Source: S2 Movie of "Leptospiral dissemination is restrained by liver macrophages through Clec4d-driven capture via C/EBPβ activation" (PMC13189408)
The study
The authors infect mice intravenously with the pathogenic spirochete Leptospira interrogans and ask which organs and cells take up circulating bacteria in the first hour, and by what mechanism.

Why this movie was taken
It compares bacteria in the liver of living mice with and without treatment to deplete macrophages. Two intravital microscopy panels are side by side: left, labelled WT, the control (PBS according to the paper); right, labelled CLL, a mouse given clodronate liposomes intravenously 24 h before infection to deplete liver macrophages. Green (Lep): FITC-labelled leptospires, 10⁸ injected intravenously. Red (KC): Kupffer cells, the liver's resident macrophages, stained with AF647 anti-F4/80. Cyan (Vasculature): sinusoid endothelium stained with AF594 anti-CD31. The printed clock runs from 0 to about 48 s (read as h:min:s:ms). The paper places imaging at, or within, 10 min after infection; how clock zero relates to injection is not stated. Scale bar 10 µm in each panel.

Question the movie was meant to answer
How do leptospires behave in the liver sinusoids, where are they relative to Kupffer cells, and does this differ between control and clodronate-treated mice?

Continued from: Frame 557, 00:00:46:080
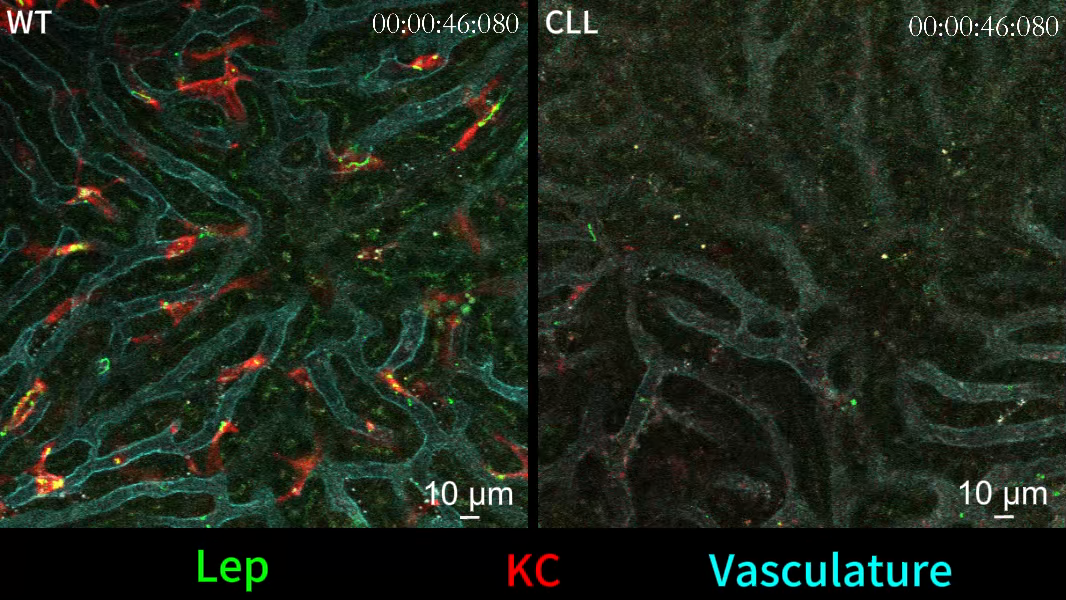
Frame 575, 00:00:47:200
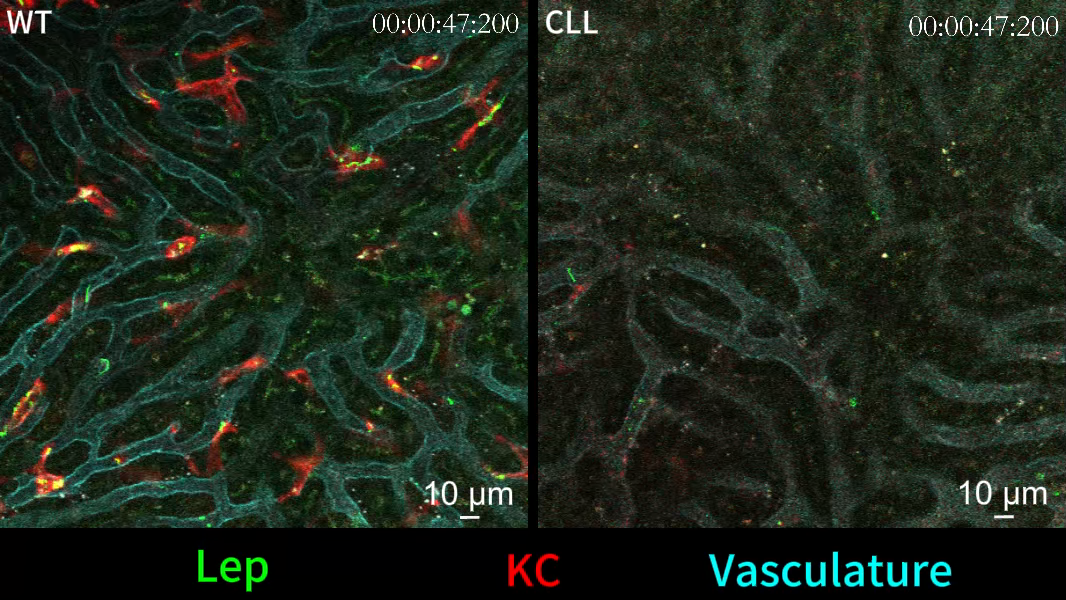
Kupffer cells in the control hold most of their leptospires over this last second or so, including the folded strand and the wavy one gained earlier, while free bacteria keep passing them. The hooked bacterium flexes without leaving its site. FITC signal next to a rounded Kupffer cell flares and weakens, which could be writhing or a focus shift. At the end, a straight leptospire appears aligned with a sinusoid wall near another macrophage, too late to tell arrest from passage.

In the depleted liver, slow blood appears to carry bacteria around obstacles they do not bind. The elongated leptospire is followed around the bend of its sinusoid, about 35 µm in just over a second, and turns its body as it goes, sometimes lying across the channel. It reaches the bright F4/80-positive remnant without slowing, on the same route that an earlier compact leptospire took. A second bacterium is seen once and then about 40 µm away, too fast for swimming if it is the same cell. By contrast, the one at the ring-shaped junction stays put and coils into an S beside smaller F4/80-positive fragments. Flow and firm arrest therefore occur side by side, and where a bacterium makes contact seems to matter more than how close it passes to a remnant.

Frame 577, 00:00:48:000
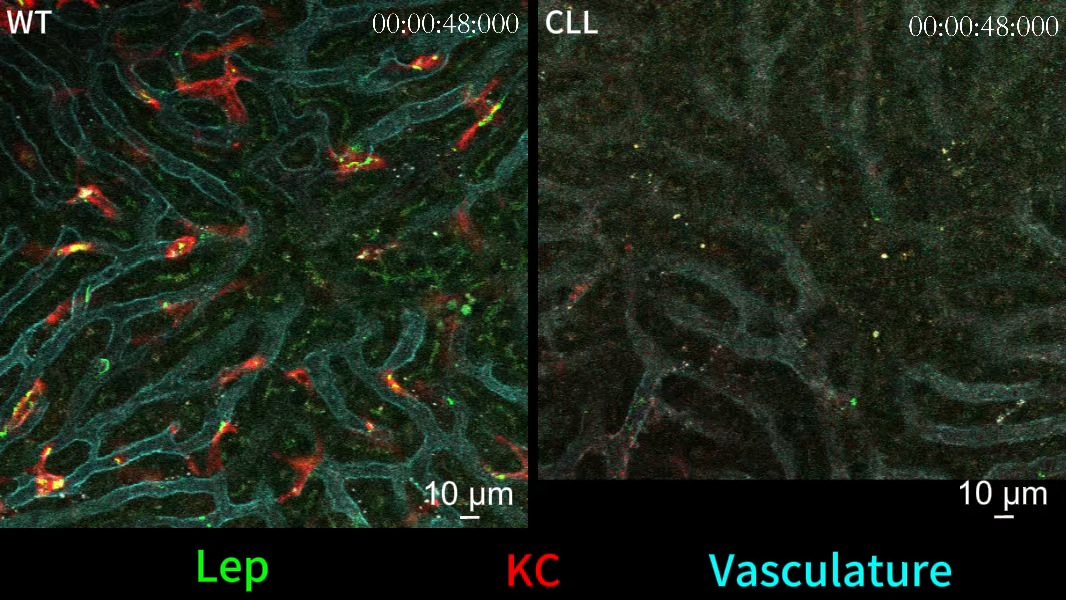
In the depleted liver, the elongated leptospire is not held by the F4/80-positive remnant: it is gone at the next scan, while the remnant stays. It had reached the remnant without slowing, so slow blood probably carried it on, as seems to have happened to the earlier leptospire on this route. Vessel outlines and autofluorescent-looking spots also change across the field, however, so the tissue probably moved in depth and loss of focus remains possible. The missing lower strip is probably motion correction, so bacteria there cannot be followed.

The leptospire at the ring-shaped junction keeps its site but tightens from an S into a compact spot, either coiling while attached or tilting out of the plane. It has now been held for about 40 s beside small F4/80-positive fragments, so either residual macrophage material or the endothelium under it can hold a leptospire firmly. Weak signal remains in the branching sinusoid.

In the control, Kupffer cells and leptospires look unchanged, apparently a repeated image, so this adds no evidence that the straight leptospire has arrested.

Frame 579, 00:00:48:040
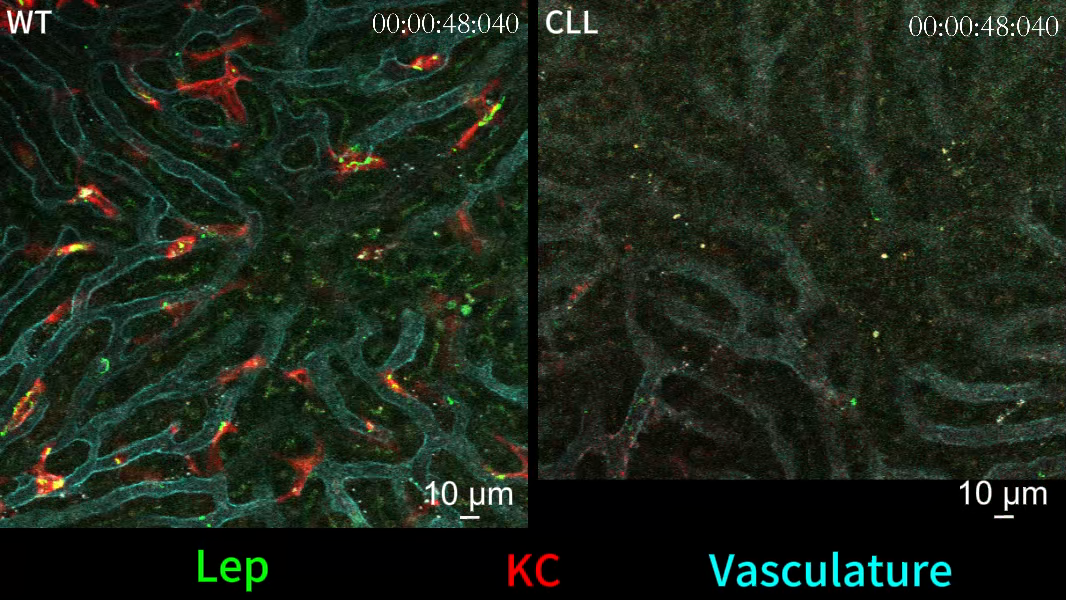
A free leptospire in the control liver fails to settle. The straight bacterium aligned with a sinusoid wall is gone at the next scan, so its appearance was probably a passage or brief wall contact rather than arrest. Nearby vessel walls and Kupffer cells remain recognizable, which makes loss of focus less likely, although a thin spirochete can tilt out of the plane. A compact FITC signal is now distinct in a sinusoid roughly 30 µm from another Kupffer cell, probably a different leptospire, but one sighting cannot show whether it is held.

Kupffer cells keep the bacteria already bound to them, including the wavy strand on the macrophage near the centre, and the hooked leptospire stays at its site. Stable capture and uncaptured passage therefore coexist even with macrophages present.

In the depleted liver, the image appears to be repeated, so the persistence of the leptospire near the junction adds no new evidence of retention.

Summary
The liver filters blood through narrow sinusoids, where Kupffer cells anchored in the channels can catch passing particles. In the control, F4/80-positive Kupffer cells already carried leptospires at 0 s, so capture probably preceded the clock, and they kept most of them through 48 s. They also gained more: a bacterium joined another at a Kupffer cell tip by about 5 s, and FITC signal arrived and stayed on other cells at about 11, 22, 29.5 and 39.5 s. Capture was not automatic, since one leptospire ran about 40 µm along a branched Kupffer cell at 17.8–19.5 s and left it. A thin leptospire away from Kupffer cells held for about 23 s and then let go.

In the clodronate-treated liver, only F4/80-positive remnants persisted, covering about 0.1% of the field against 4.5% in the control at 0 s. Single leptospires could be followed there as they were carried, slowed, slid at 7–20 µm/s along sinusoids, or stopped. One slowed over a second and arrested at 8 s at a ring-shaped junction, beside F4/80-positive fragments, and stayed there to the end. Flow, motility and intermittent adhesion to endothelium or remnants probably all contributed.

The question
The movie answers this partly. In the control, the lasting FITC signal is mostly on Kupffer cells, which keep it and add to it (0, 11, 22, 29.5, 39.5 and 48 s), while other leptospires pass or attach elsewhere. In the treated liver, bacteria lie free in sinusoids without intact Kupffer cells, and some slide for tens of micrometres (16–29 s and 45–47.5 s), yet several are retained (the junction bacterium from 8 s, another from 34 s). This supports Kupffer cells as the main and steadiest anchors, with weaker retention left after depletion. It does not show faster turnover without them: brief, unattached sightings were no more frequent in the treated field than in the control. That comparison is weak, because the treated plane drifts in depth throughout, its vessel pattern matching the start only about half as well by 24 s, so losses there may be focal. It is one field per condition, scans are a third of a second apart by the printed clock, and surface binding cannot be separated from engulfment.

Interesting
1. A leptospire lands on the central Kupffer cell at 22 s as a straight streak and turns wavy by 40–48 s. It may be bound but not fully engulfed, with part of the body still moving. I am fairly confident of the landing, less so of the flexing, because focus also changes. Fast 3D imaging, a pH-sensitive label or antibody access to external bacteria would test this.

2. Two control leptospires hold on without an evident Kupffer cell: the hooked one flexes at one site for 48 s, and the thin one lets go at 24 s. Endothelium, or a macrophage process out of plane, may tether them. I am sure of persistence, unsure of the anchor. Z-stacks with markers for endothelium, neutrophils and platelets, plus blocking antibodies, could identify it.

3. In the treated liver, one leptospire stops for 40 s beside F4/80-positive fragments, whereas two others pass a larger remnant without slowing. Residual macrophage material may still bind bacteria, or endothelium may be the anchor and the fragments incidental. Confidence is low with so few events. Counting arrests against distance from remnants, in a fully macrophage-deficient mouse as well, would separate these.

4. An elongated leptospire in the treated liver crosses about 80 µm of a looped sinusoid (16.5–24 s) with its body often lying across the channel. That argues for drag by slow blood rather than swimming. Flow tracers imaged beside live and killed bacteria would test it.

